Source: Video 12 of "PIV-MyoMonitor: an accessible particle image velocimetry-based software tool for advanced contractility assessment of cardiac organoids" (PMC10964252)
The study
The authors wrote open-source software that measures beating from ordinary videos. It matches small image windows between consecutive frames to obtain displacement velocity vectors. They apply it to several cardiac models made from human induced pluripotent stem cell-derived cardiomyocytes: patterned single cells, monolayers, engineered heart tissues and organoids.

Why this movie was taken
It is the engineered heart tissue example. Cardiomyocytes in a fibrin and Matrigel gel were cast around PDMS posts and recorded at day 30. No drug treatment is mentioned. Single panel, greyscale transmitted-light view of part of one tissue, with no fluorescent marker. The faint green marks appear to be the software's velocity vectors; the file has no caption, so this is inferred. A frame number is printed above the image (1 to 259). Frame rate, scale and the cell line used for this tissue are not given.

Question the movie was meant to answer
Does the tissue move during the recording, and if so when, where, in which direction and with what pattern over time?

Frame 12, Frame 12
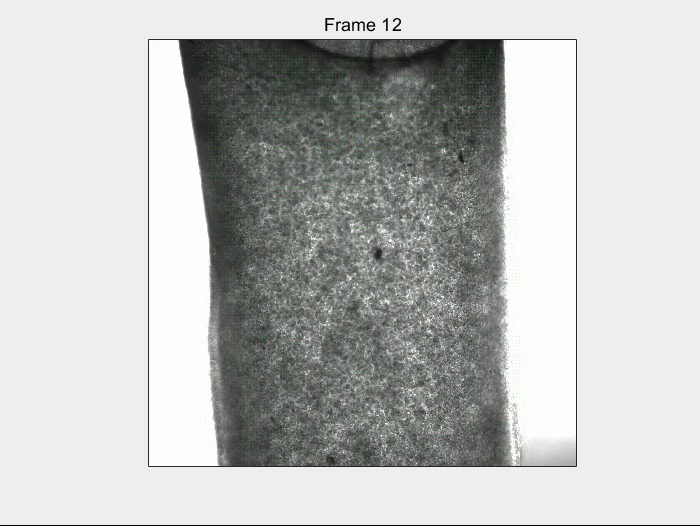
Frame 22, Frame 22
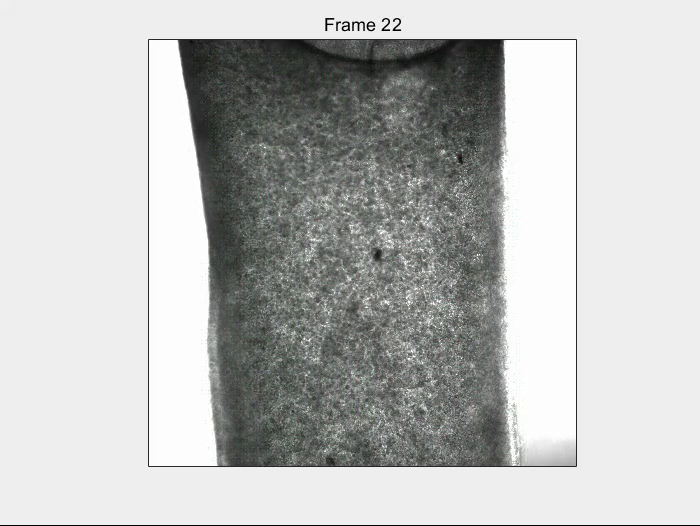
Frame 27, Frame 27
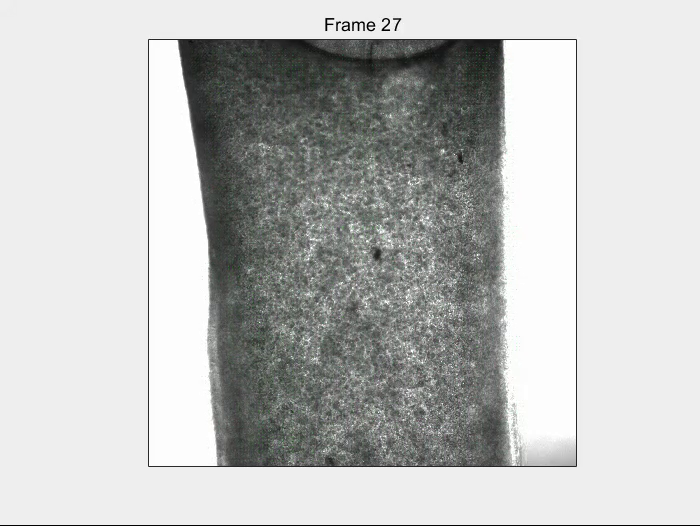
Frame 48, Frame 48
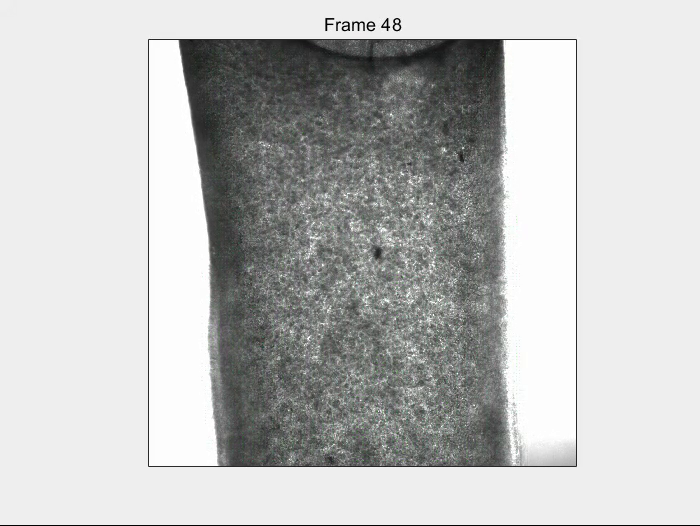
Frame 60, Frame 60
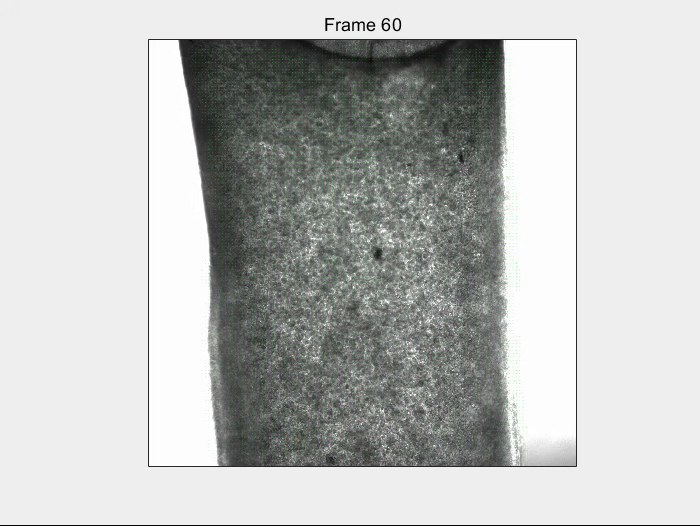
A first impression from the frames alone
Tissue beside the post is slightly stretched before it shortens, at the start of the beats. Seen: tracked texture shows the central speck moving with or just ahead of the post edge at onset (clearest at frames 8-10, 157, 208 and 254-256). The post-end segment is briefly lengthened while tissue beyond the speck is already shortening, then it shortens last and fast. Known: early stretch of a late or weak segment wastes work and can alter its force through length dependence; similar pre-stretch is described in hearts with asynchronous activation. Inference: the post end may be activated later, hold weaker or fewer myocytes, or lag because of slack and friction at the post. If activation is late, one post reading would mix two regions that are out of step. The stretch is very small, so tracking error must be excluded.

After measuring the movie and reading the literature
Tissue beside the post stretches before it shortens
In one strip of lab-grown human heart muscle, the tissue between the support post and a central mark was pulled about 0.1% longer at the start of all six recorded contractions, while tissue farther from the post was already shortening in the middle of the strip; the cause is untested.

The tests that would settle the cause could not be run: there is no raw video, no calcium or voltage record, no pacing from either end and no second tissue. What follows is movement in one tissue over six onsets.

The strip of engineered heart muscle is seen from one post downward. If all of it contracted together, every part would start to shorten at once. It does not. I tracked tissue texture to a fraction of a pixel against its resting position. In 6 of 6 onsets the central speck moves ahead of the post edge. The distance between them grows by 0.13-0.28 px, about 0.1%, against a resting scatter of 0.039 px; it then falls by about 0.5% in the five full beats. Texture pairs that avoid the post edge lengthen in the centre and left; on the right the effect is close to noise. In the centre, tissue beyond the speck starts to shorten about four frames earlier. So the observation is right, but the stretch is graded along the strip, and 'fast' late shortening is not supported.

Because the stretch is small, I tried to create it falsely. Synthetic synchronous beats gave at most 0.034 px even after video encoding. Encoding does distort its size, so 0.1% is approximate. An early 0.6% result of mine came from the image border and was dropped. The authors' speed heatmap of the same recording matches my tracking (r=0.97); the speck zone moves faster early in 5 of 5 beats in the centre and left, 3 of 5 on the right. Speed includes sideways motion, so this is support and not proof.

Shortening starts lower in the view first in 5 of 5 full beats, but a straight gradient explains only half the scatter, and part of the right side breaks the order. The likely reading is that early tissue pulls late tissue, as in asynchronous hearts. Why it is late is untested. With scale and frame rate inferred from the paper, the lag is roughly 1 cm/s, against about 16 cm/s for calcium in a similar tissue. Slow local conduction and slower force near the post both remain open.

The paper reports contraction running from top right to bottom left; the shortening order I measure runs the other way. It shows no strain or pre-stretch (Fig. 3). The nearest study paced such tissues from one end and could not identify dyssynchrony between posts, and regional strain asynchrony is known in microbundles. What is left as new is a small onset pre-stretch in one unpaced tissue.

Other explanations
1. Tracking noise or compression making low-contrast post tissue lag. Against: synthetic synchronous beats gave at most 0.034 px; heatmap order in 5 of 5 beats centre and left. For: real encoder settings are unknown, encoding distorts size, and heatmap speed includes sideways motion. About 5%.
2. Post edge at another focal depth, or border leakage. Border leakage did create my first 0.6% signal; texture-only pairs away from it still lengthen in centre and left. About 3%.
3. Sideways bending or out-of-plane motion seen as lengthwise strain. Sideways motion reaches about 1 px, and pre-stretch is weak on the right, which fits some bending. Left and centre lengthening together argues against it as the sole cause; depth motion cannot be tested. About 7-10%.
4. Weaker cells with the same timing. A series strip on an elastic post should then lengthen throughout or shorten less (inference), not lengthen and then shorten with a later peak. Unlikely alone; weaker plus slower remains open.
5. Slack, friction or drag at the post. Rough estimate: nN-scale drag and inertia, far below EHT force (established knowledge, not measured). Texture pairs not touching the post also lengthen. Unlikely.
6. Residual slow relaxation. Post-speck length is flat from t=-9 to -5 before the extra rise. Unlikely alone.

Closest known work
Nearest: PMC8828044 (opened): human EHTs on silicone posts paced from one end; calcium wave about 0.16 m/s; could not identify mechanical dyssynchrony between posts. Same: tissue type and question. Differs: paced, post readout, no strain within the tissue in the passages read.
PMC10965069 MicroBundleCompute (opened): subdomain strain; peak contraction not in the same frame in all subdomains. Same: asynchronous regional strain. Differs: passages read do not describe stretch at onset.
PMC13492994 (opened): synchrony metrics in 670 microbundles. Differs likewise.
PMC10250274 (opened): early systolic positive strain peaks in patients with asynchronous activation. Same phenomenon, whole heart.
PMC12143780 (opened): extending wave ahead of contraction in frog skeletal fibres. Similar mechanics, about 5 m/s.
PMC6895104 (opened): beating propagation in cardiomyocyte culture; no pre-stretch in passages read.
Left as new: only the small onset pre-stretch at the post end of one unpaced EHT, and the conflict with the published direction. Papers were read by passage, not in full.

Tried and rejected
Strain in rows 62-94 with a wide spatial filter: 0.6% stretch throughout contraction, caused by the static frame border; repeated on the cropped image. Frame differences and green-overlay area as motion signals: too noisy for onset. Block-wise strain-rate maps: lower-to-upper order visible, single blocks and right edge noisy. Literature searches 16-18, 23-25, 27, 28 found no EHT onset pre-stretch. Not possible here: raw video, calcium or voltage, blebbistatin, pacing from each end, a second tissue.

